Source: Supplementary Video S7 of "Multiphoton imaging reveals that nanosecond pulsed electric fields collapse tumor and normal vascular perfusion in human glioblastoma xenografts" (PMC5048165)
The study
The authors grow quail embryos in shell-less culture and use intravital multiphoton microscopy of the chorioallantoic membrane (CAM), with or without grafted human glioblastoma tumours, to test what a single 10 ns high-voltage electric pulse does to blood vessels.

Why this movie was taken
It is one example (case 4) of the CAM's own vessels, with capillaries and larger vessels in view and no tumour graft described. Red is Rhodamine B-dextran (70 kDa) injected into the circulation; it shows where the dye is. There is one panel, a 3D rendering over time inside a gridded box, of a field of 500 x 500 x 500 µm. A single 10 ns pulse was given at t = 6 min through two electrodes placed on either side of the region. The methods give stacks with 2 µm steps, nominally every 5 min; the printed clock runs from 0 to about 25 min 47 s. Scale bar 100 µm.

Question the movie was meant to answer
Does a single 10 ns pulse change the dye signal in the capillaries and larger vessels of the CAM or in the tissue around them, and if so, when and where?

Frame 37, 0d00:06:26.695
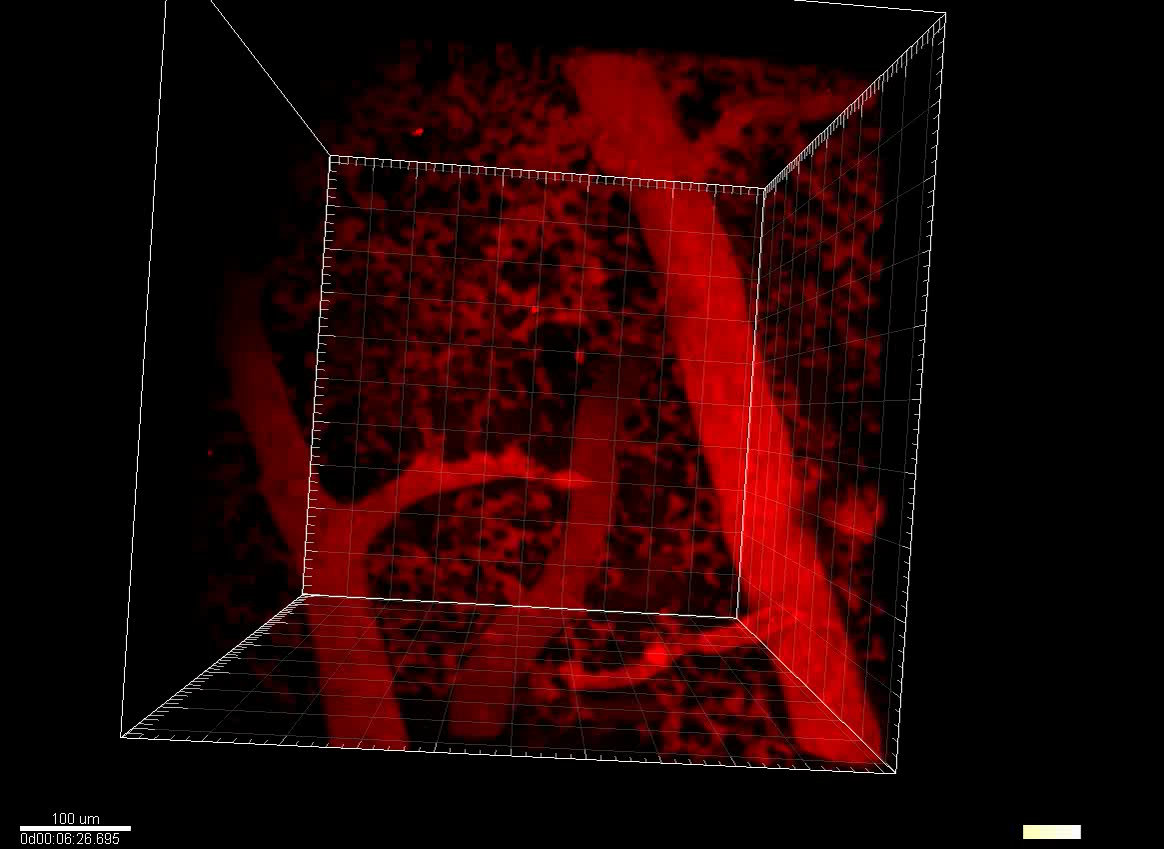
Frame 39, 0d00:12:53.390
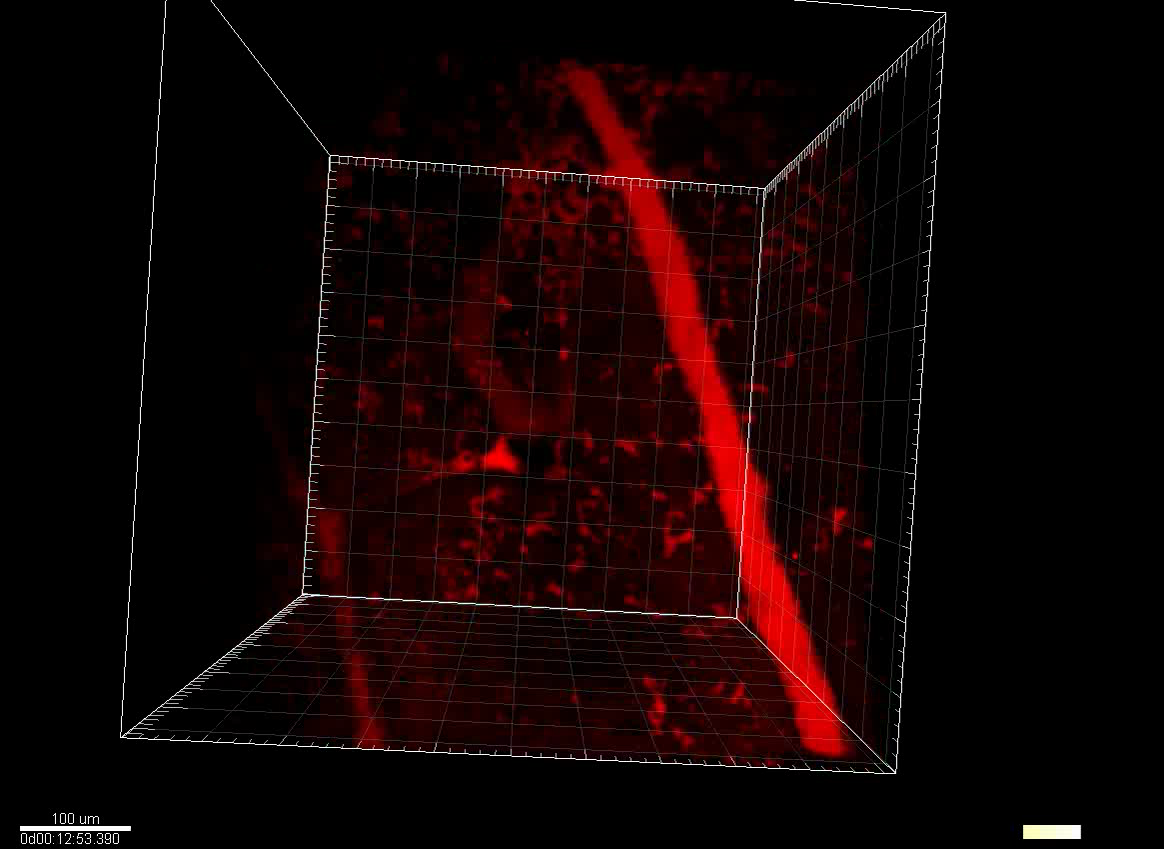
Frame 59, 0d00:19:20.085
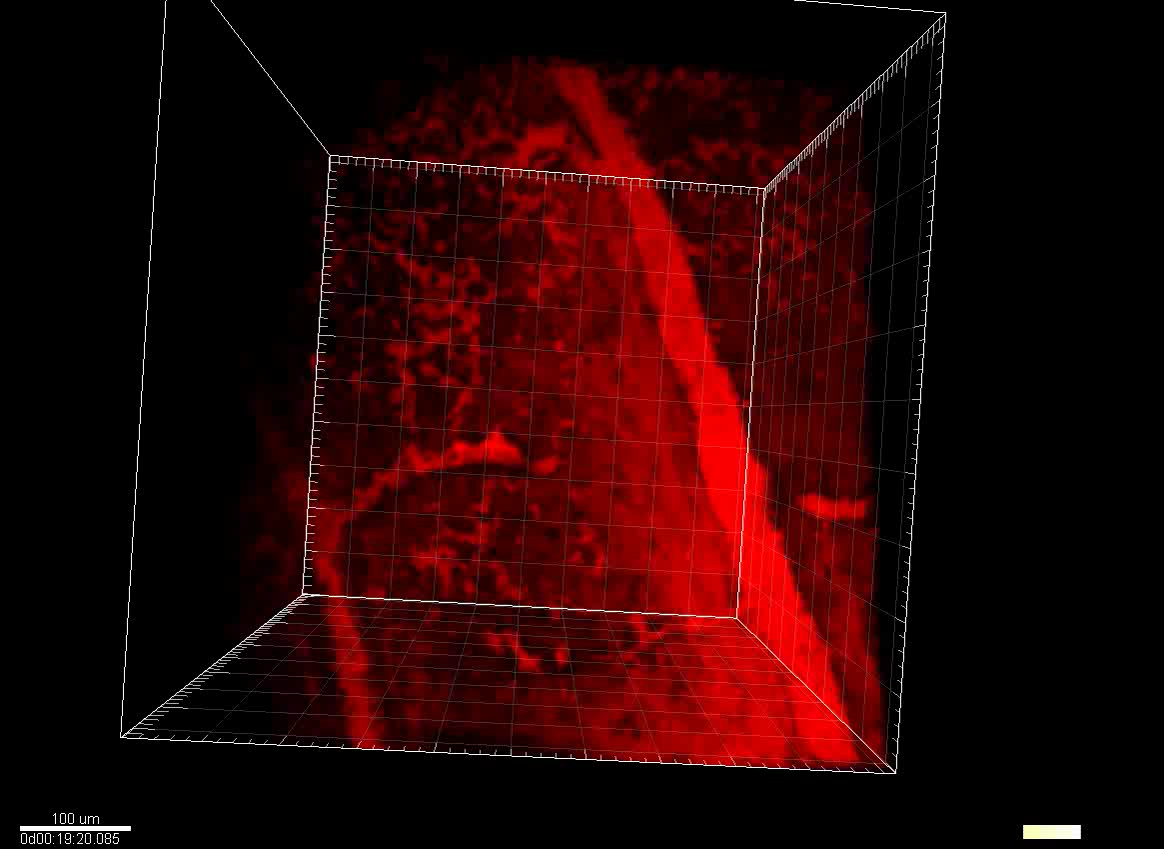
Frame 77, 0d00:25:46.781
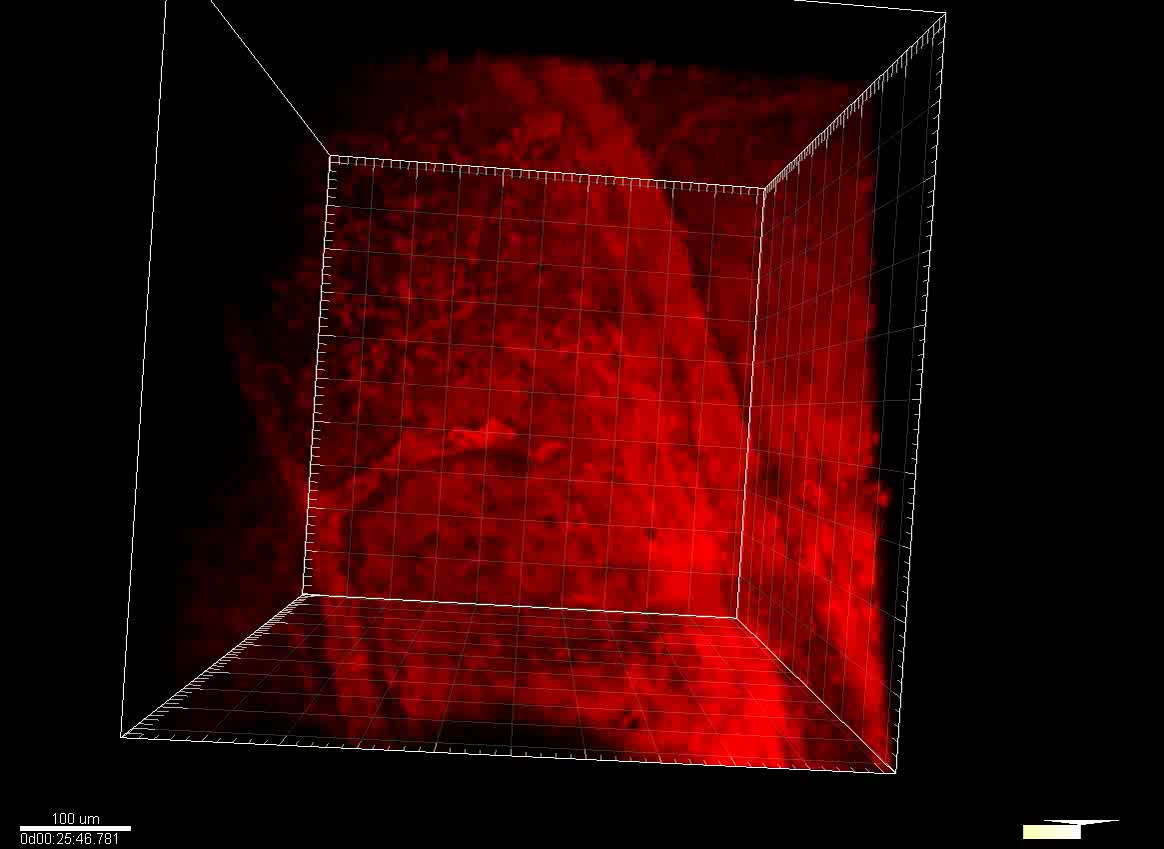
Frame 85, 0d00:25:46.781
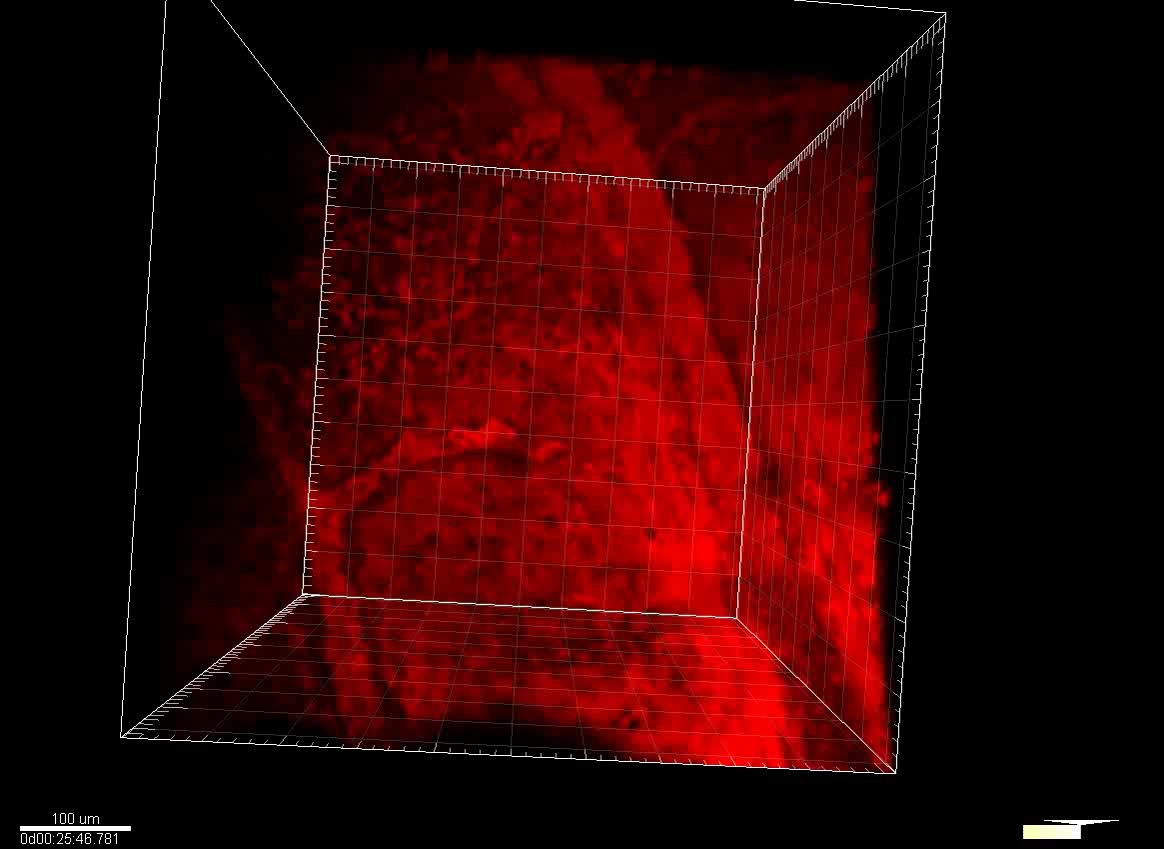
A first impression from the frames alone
More dye after the shutdown: the field appears to gain dextran, so some vessel probably delivered plasma while the bed was narrowed. Seen: at 12 min 53 s dye is almost confined to the narrowed wide trunk, the thin second trunk and small pockets. By 19 min 20 s the wide trunk is still bright and slightly wider, branches have refilled, and a broad area of tissue also holds dye. At 25 min 47 s most of the tissue holds dye. Inference: dye already present at 12 min 53 s could not easily fill the tissue without emptying the trunk, yet the trunk had not emptied at 19 min 20 s. Dextran was therefore probably brought in by flow between these stacks. The notes call flow unproven, and this mass-balance argument is indirect evidence for it. Rendered brightness is not a true sum, and dye could also spread in from outside the field.

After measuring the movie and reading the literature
Leaking tissue probably gained dye from outside view
In one quail embryo membrane given a very short electric pulse, the dye signal fell by half and then rose above its starting level while the main vessel stayed bright, so fresh dye probably entered the view, perhaps by renewed blood flow, although flow itself was not measured.

The question is whether this membrane's tissue filled with dye already trapped when its vessels shut down, or whether more dye arrived. The decisive tests, raw lumen and tissue sums and a measure of flow, cannot be run on a rendered movie. One test that could be run went against the stronger reading and is given below.

The observation is real. The movie holds five stacks. Rendered red falls from 36.2 to 15.65 at 12:53, then rises to 37.9 and 47.8. The wide trunk halves in width, then widens in 24 of 29 rows by 19:20. Tissue beside it brightens from about 35 to about 155, and its darkest tenth rises too, so this is haze as well as refilled capillaries. A display change does not explain it: in unsaturated rows the trunk changes 1.03 times, the tissue 3.2 times.

Did the trunk gain dye? Width squared times brightness rises in 26 of 29 rows (x1.42), but with nearby haze subtracted it falls to x0.70, in all 29 rows. Which is right depends on the rendering. One vessel crossing looks like a maximum, for which subtraction is wrong; one crossing is not proof.

The budget survives either way. The new tissue signal equals the whole trunk's content at a depth of 7-12 µm, or 30% of it at 2-3.5 µm. A real haze is probably thicker, though its depth was not measured. I put dye entry into the field at about 85%, and entry mainly through vessels at about 65%. Passive refill and flow remain indistinguishable.

Other evidence is mixed. In the other bleeding movie the tissue gains beside a bright vessel, but the lumen shrinks (up in 1 of 26 rows) and could itself supply 20-39 µm of haze, so inflow is not required there. The one non-bleeding movie shows no such build-up, only a faint glow that also lies outside the tissue. In the last S7 interval the trunk loses signal, and the right-hand gain grows towards the border, which favours spread from outside at that stage.

The source paper plots the rise in bleeding membranes to about 247% and calls it extravasation; Fig. 5k-o shows a bright vessel amid spreading haze. It does not draw the inflow inference. The nearest earlier work is stronger: dextran injected after longer pulses filled mouse skin vessels within about 10 min and leaked from about 6 min. Reperfusion after lock and delayed leakage are also known.

So one movie probably shows dye entering a leaking field after a single 10 ns pulse: a plausible new instance of known behaviour, with the route unproven.

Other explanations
1. Redistribution of dye already in the field: about 10%. For: haze-subtracted trunk proxy x0.70, 0/29 rows up; later trunk dimming; S5 lumen falls as its tissue gains. Against: the S7 haze would have to be thinner than about 2-3.5 µm if 30% of the trunk paid for it, or 7-12 µm if all did.
2. Dye entering mainly through tissue or surface fluid from leaks outside the field: about 20%. For: the left haze rises down the trunk towards the lower edge, 92 to 199; right-hand late gain at y 400 rises from 41 beside the trunk to 99 further out; S3 has a smooth glow outside the tissue silhouette. Against: at 19:20 the left haze is strongest within 60 px of the trunk and falls with distance; it would not refill the trunk, if the trunk truly refilled.
3. Display or detector gain: about 2%. Against: x1.03 in trunk beside x3.2 in tissue.
4. Focus or tissue shift making 12:53 falsely dark: about 5%. For: structures move between stacks, and trunk brightness wanders. Against: trunk bright at 12:53; the tissue floor later rises far above baseline.
These can act together and do not sum to one.

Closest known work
Nearest: PMC3464392 (opened, passages): mouse skin, longer pulses, FITC-dextran. Same: transient constriction, vascular lock, leak. Dextran injected 30 s after the pulses filled vessels by about 10 min and leaked from about 6 min, so delivery after pulsing was shown directly. Left as new here: one 10 ns pulse, quail CAM, three-dimensional view, and only an indirect budget in 1 movie.
PMC3608732 (opened, passages): 70 kDa dextran; lock of about 10 min in tumour vessels, then partial reperfusion; constricted normal vessels leak. Differs in species and pulses.
PMC4368817 (opened, passages): 70 kDa leakage modelled with a delay ascribed to transient constriction and altered flow; no field budget.
PMC5048165 (source, opened): gain plotted and called extravasation; inflow not inferred.
PMC5975571 (abstract opening only): electrical vasoconstriction.

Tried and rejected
Fixed trunk mask alone (the trunk moves and narrows). Fixed 75%-of-peak width (haze reaches the threshold in lower rows). Trunk width at 25:47 (haze nearly matches the lumen). Total red as dye mass (not a sum). The argument that lumen refill proves flow was downgraded after haze subtraction reversed it. The idea that bleeding and non-bleeding cases differ by early return of supply was dropped: S5 shows no refill, and the S3 lumen is roughly steady (proxy up in 17/30 rows, x1.03). Haze depth could not be recovered: S6 is pre-pulse. Searches 28, 35 and 36 gave nothing closer.

